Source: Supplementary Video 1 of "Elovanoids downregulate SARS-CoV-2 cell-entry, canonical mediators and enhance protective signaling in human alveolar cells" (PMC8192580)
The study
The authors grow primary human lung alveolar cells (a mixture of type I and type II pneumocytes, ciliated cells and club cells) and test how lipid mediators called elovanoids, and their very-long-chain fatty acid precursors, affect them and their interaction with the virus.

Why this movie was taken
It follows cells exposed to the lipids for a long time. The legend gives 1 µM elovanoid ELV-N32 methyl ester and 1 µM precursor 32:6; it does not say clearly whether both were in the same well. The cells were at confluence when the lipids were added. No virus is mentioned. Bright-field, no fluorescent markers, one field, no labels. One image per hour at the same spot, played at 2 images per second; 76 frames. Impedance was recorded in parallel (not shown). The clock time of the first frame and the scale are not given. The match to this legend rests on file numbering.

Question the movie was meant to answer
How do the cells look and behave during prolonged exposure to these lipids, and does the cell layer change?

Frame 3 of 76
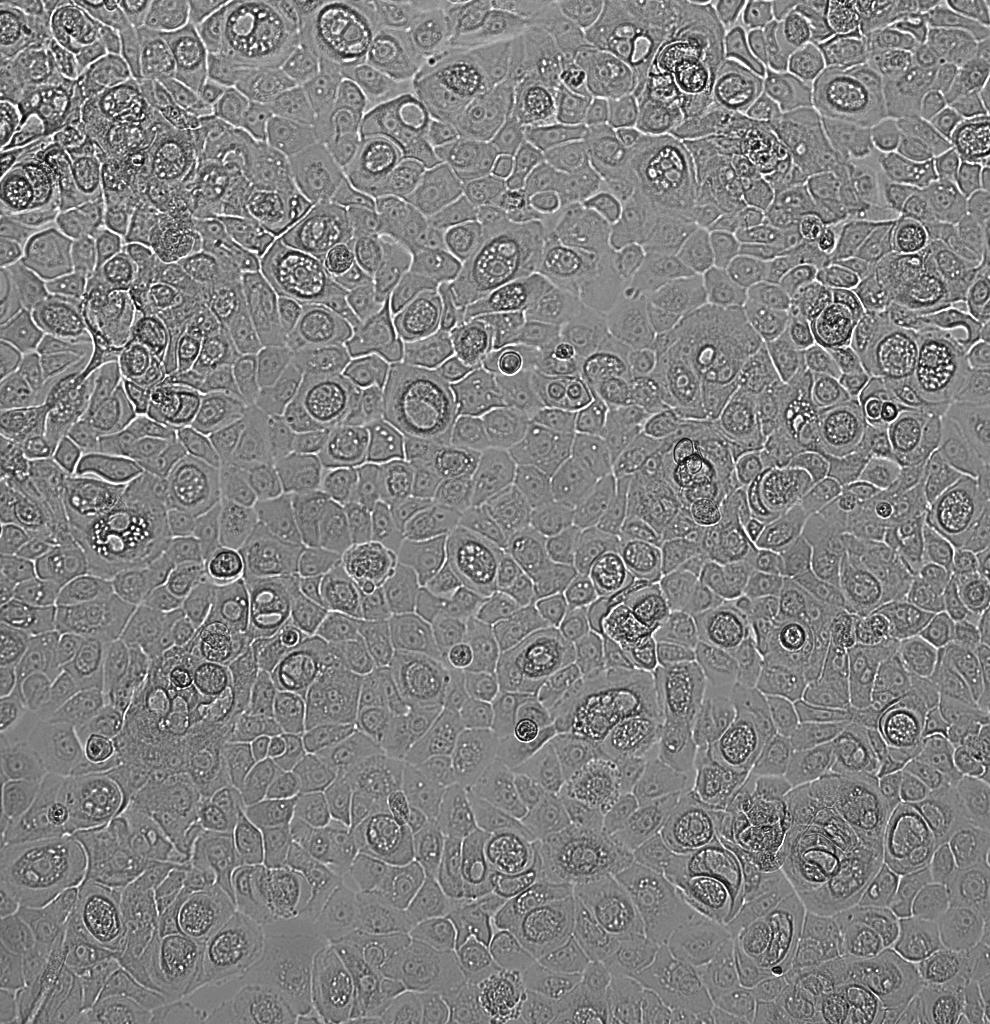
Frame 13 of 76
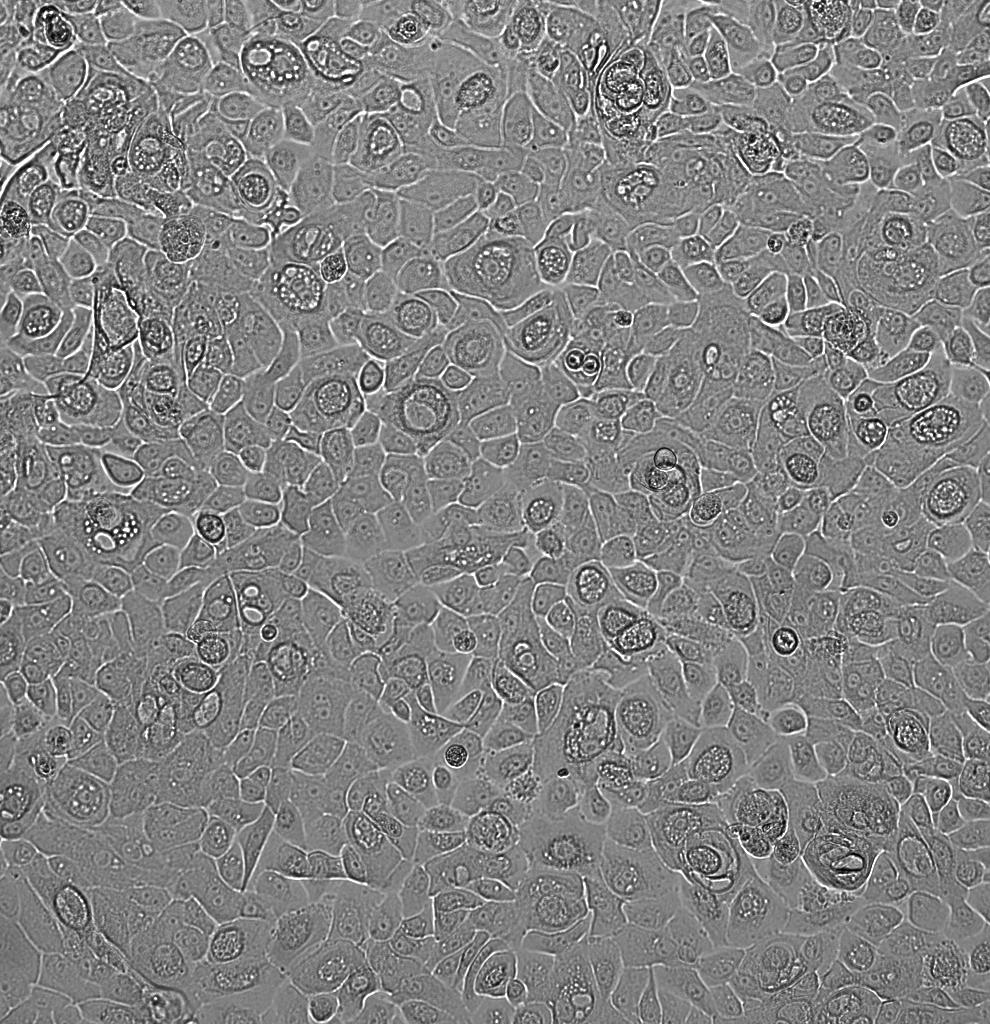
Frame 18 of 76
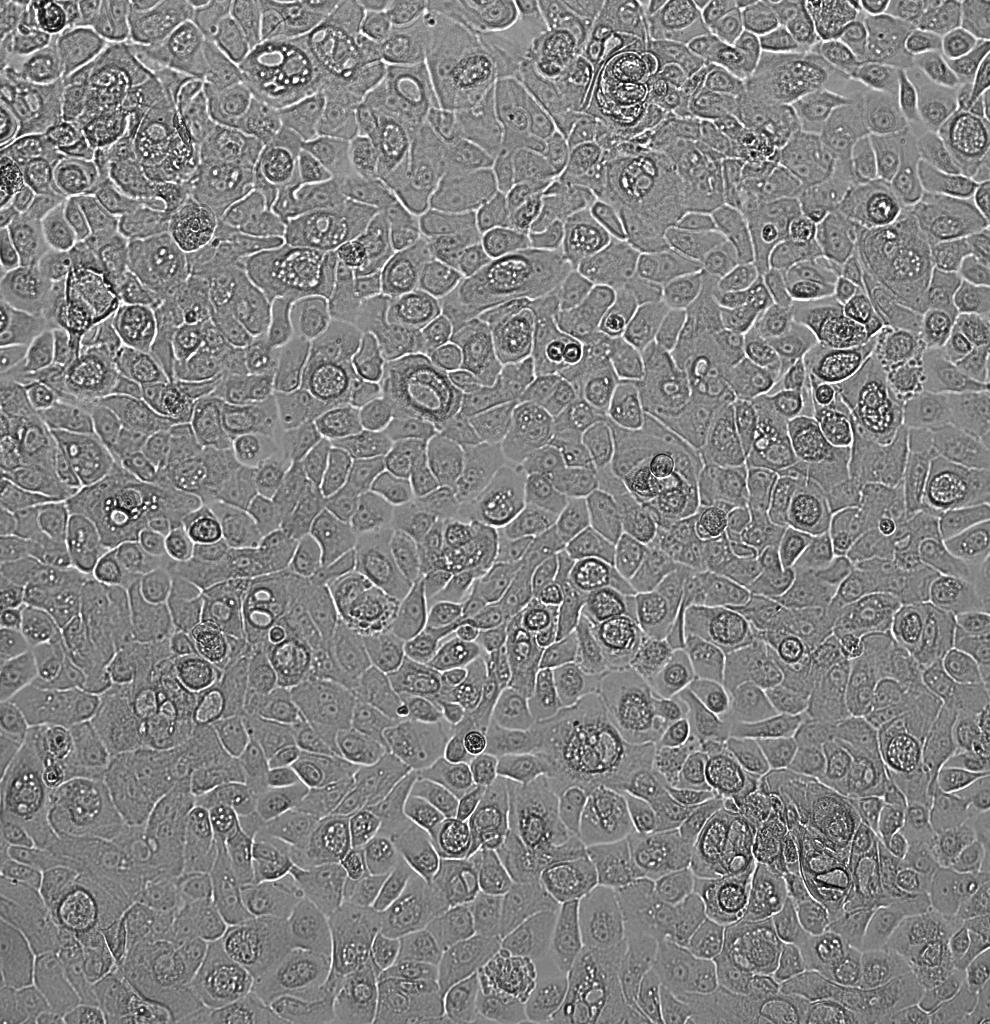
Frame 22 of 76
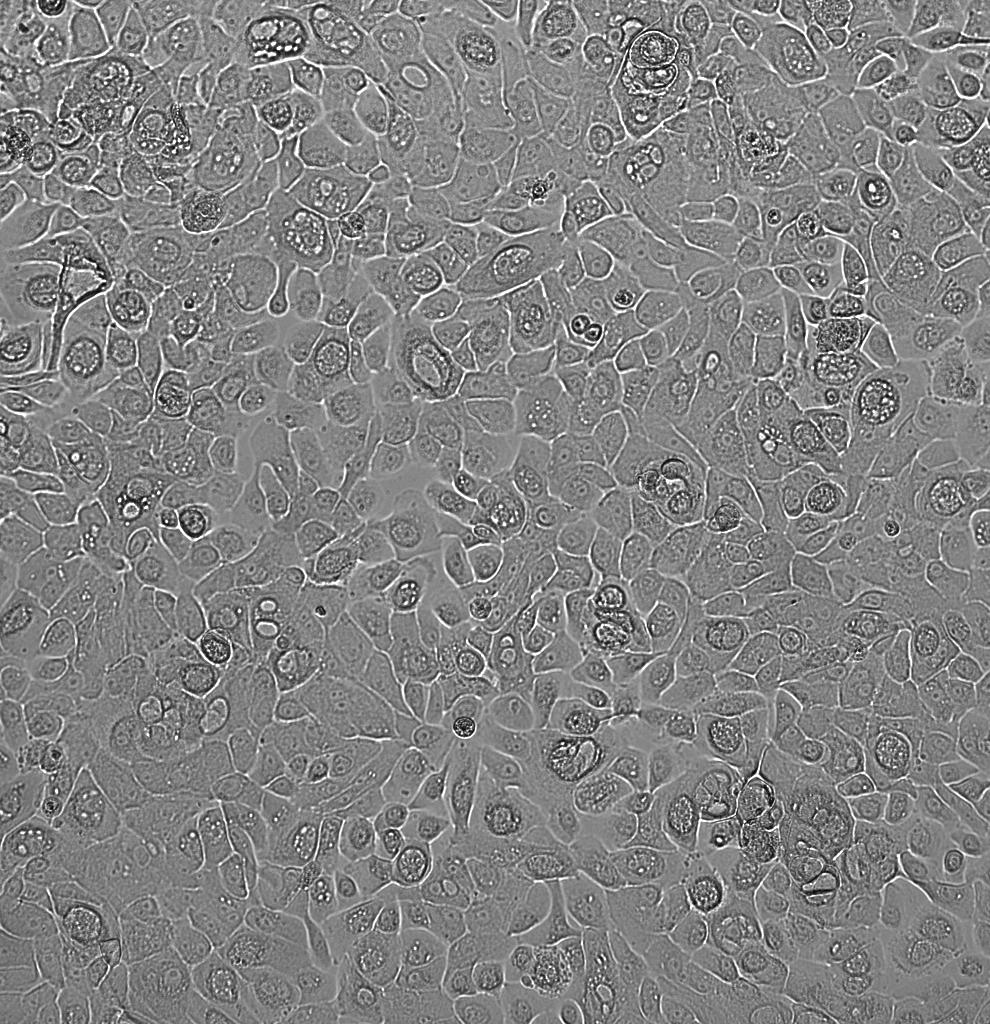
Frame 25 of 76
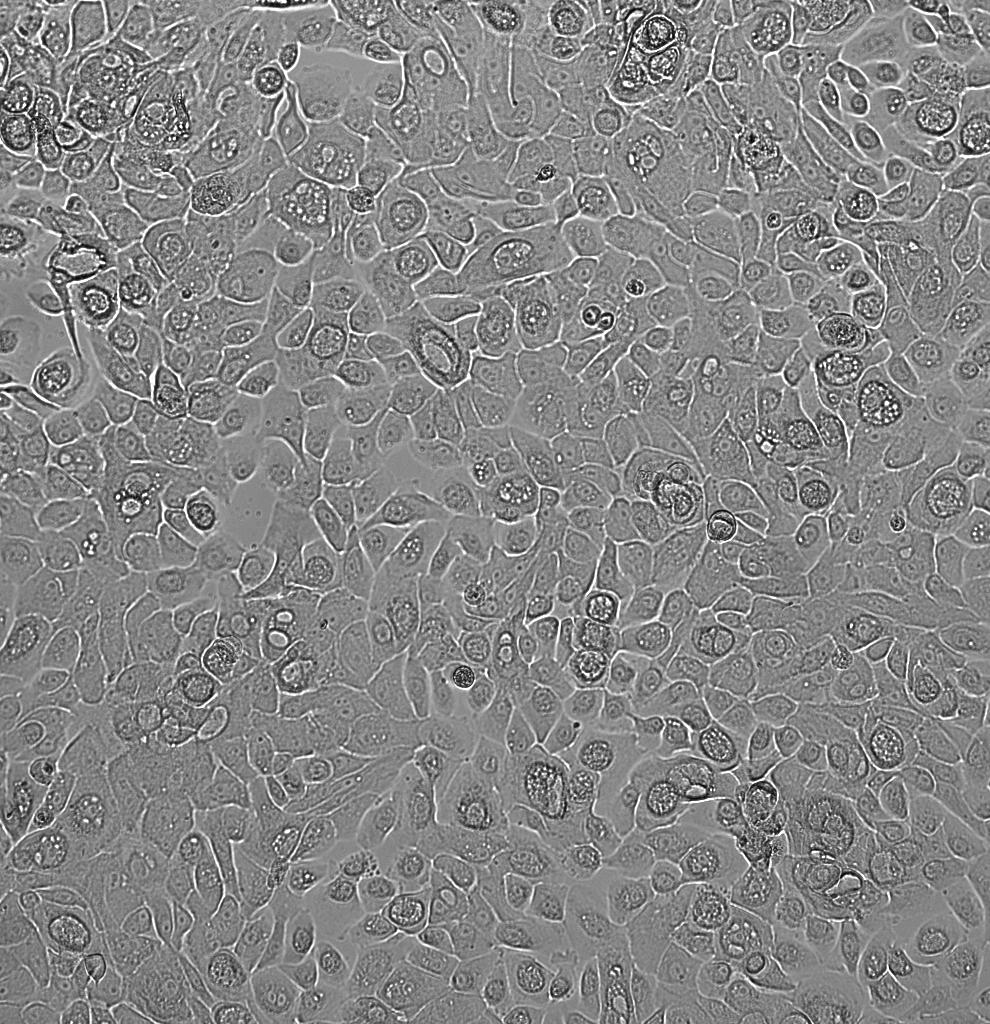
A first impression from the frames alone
Vesicles coarsen inside a persistent vesicle-rich cell, and a few large compartments end up circling its centre. In the frames, this cell first holds many fine refractile vesicles (frames 3-13), then medium ones (about 16-31), then fewer large compartments arranged in a ring around a central area (about 42-63 and still at 76). Lower in the sheet, cells with large petal-like compartments become prominent from about frame 43 and stay so. The notes record that vesicle-rich cells were present from the start, but not this slow change in vesicle size and number. Established knowledge: type II cells store surfactant in lamellar bodies, and lipid droplets or endolysosomes can fuse or swell. Inference: this could be lipid loading, failed secretion with lamellar-body fusion, or endolysosomal vacuolation. A change in focal plane or cell thickness could account for part of it, and no control shows that the lipids are involved.

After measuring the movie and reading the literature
No vesicle coarsening; a cell may leave another
The lung cell said to merge its many small vesicles into a ring of large ones already has that ring in the third hourly image and shows no measurable coarsening, while one of the cells with petal-like compartments looks as if a living neighbour had been lodged in it and moved out.

What could not be tested comes first: there is no vehicle well, z-stack, stain or membrane marker, so neither the nature of the vesicles nor a lipid effect can be judged.

The claim was that a vesicle-rich lung epithelial cell slowly turns many fine vesicles into a few large compartments in a ring. That cell can be followed to the end, but its ring and its larger polar compartments are already there at frames 3-7; only frame 1, in different focus, looks finely granular. In 35 frames the bright bodies numbered 31.3±2.6 early and 30.5±1.1 late, with no growth of the median or largest body. A stricter count with shifted centres agreed: 17.3 early, 18.1 late, and no clearing of the centre. Artificial strong merging roughly halves the count, but mild merging is hard to detect and slight blur alone changes it. So gross coarsening is excluded in this one cell; small mergers are not. In a neighbouring cell the median body shrank.

The field-wide picture is mixed. The ratio of large to small spots rises from 0.017 at frame 2 to 0.045 at frame 13 and falls to 0.020 at frame 76; the virus movie also rises and falls. It does not settle the matter.

The petal-like cells lower in the sheet are real, and two were followed. In cell B, fine vesicles seem to give way to medium compartments beside two large lobes. This speaks for some coarsening, but both lobes have counterparts at frames 3 and 16, and my segmentation misses them.

Cell C has a different history. A round vesicle-rich body sits against and within concentric outlines up to frame 15, reaches the edge at frame 16, is outside by frames 17-18, and spreads as a separate cell by frame 27. A bright compartment is left where it had been, and smooth petals persist to frame 76. I infer that a living cell left a cell-in-cell arrangement, at even odds; one cell lying over another is the main rival. In one crop of the virus movie a similar round body and crescent is seen early, but no clear exit.

The source paper uses the movie only for survival, and shows static perinuclear Oil Red bodies. The cells are commercial small-airway epithelial cells at passage 4. Exit of inner cells is known: 4 of 13 in adherent MCF7. What remains is one unproven case in primary airway cells, not a new process, and no support for lipid loading or lamellar-body fusion.

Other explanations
1. True vesicle fusion in cell A: 0.07. Against: no fall in count or growth of the largest body.
2. Lipid loading by 32:6 or ELV-N32 as the cause of any of this: 0.05. Untested for want of a vehicle well. Against: similar cells at the start and in the virus movie; median body in cell D shrank.
3. Real vacuole coarsening in cell B (1 of 2 petal cells): 0.4. For: fine vesicles give way to medium compartments by eye. Against: large lobe already at frame 3, focus, rotation, no reliable measurement.
4. Cell C is a cell lying over or under its neighbour rather than inside: 0.4. For: one focal plane, no membrane marker, and the vesicle-rich zone at upper left makes the host's identity uncertain. Against: concentric outlines in frames 6-15.
5. Focus or thickness: contributes to appearance, especially frame 1.

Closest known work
PMC5624876 (passages opened): nearest. Hourly time-lapse of entosis in adherent MCF7; inner cell exited in 4 of 13, degraded in 9 of 13; hosts with large vacuoles and crescent nuclei. Same: round inner cell, crescent, exit. Different: tumour line with proof by electron microscopy. Left as new here: one unproven case in primary airway cells. The paper also lists entosis in normal human keratinocytes (Garanina 2015, reference seen, not opened), so normal cells are not new either.
PMC3897396 (passages opened): enlarged lamellar bodies in LRRK2-null rat type II cells; genetic, no slow coarsening. PMC4393197 (passages opened): human type II cells in culture with lamellar bodies; no vesicle time-lapse. PMC8192580 (opened): static Oil Red images. PMC8771840 and PMC13624778 (abstracts in search only): lamellar body-autophagosome fusion; label-free droplet tracking.

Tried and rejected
A check counts discarded: recentring drifted to borders and the neighbour (its component count and median area fell, rho -0.32 and -0.37; blob count was flat). Segmentation of cell B missed the large lobes and is not evidence against vacuolation. Whole-field ratio is too focus- and debris-sensitive to decide either way. Cell D counts vary between 6 and 18 with missed detections. The clearing-centre impression in cell A failed. One search for cell exit in normal epithelium gave no relevant paper. No vehicle, z-stack or membrane stain could be tested.

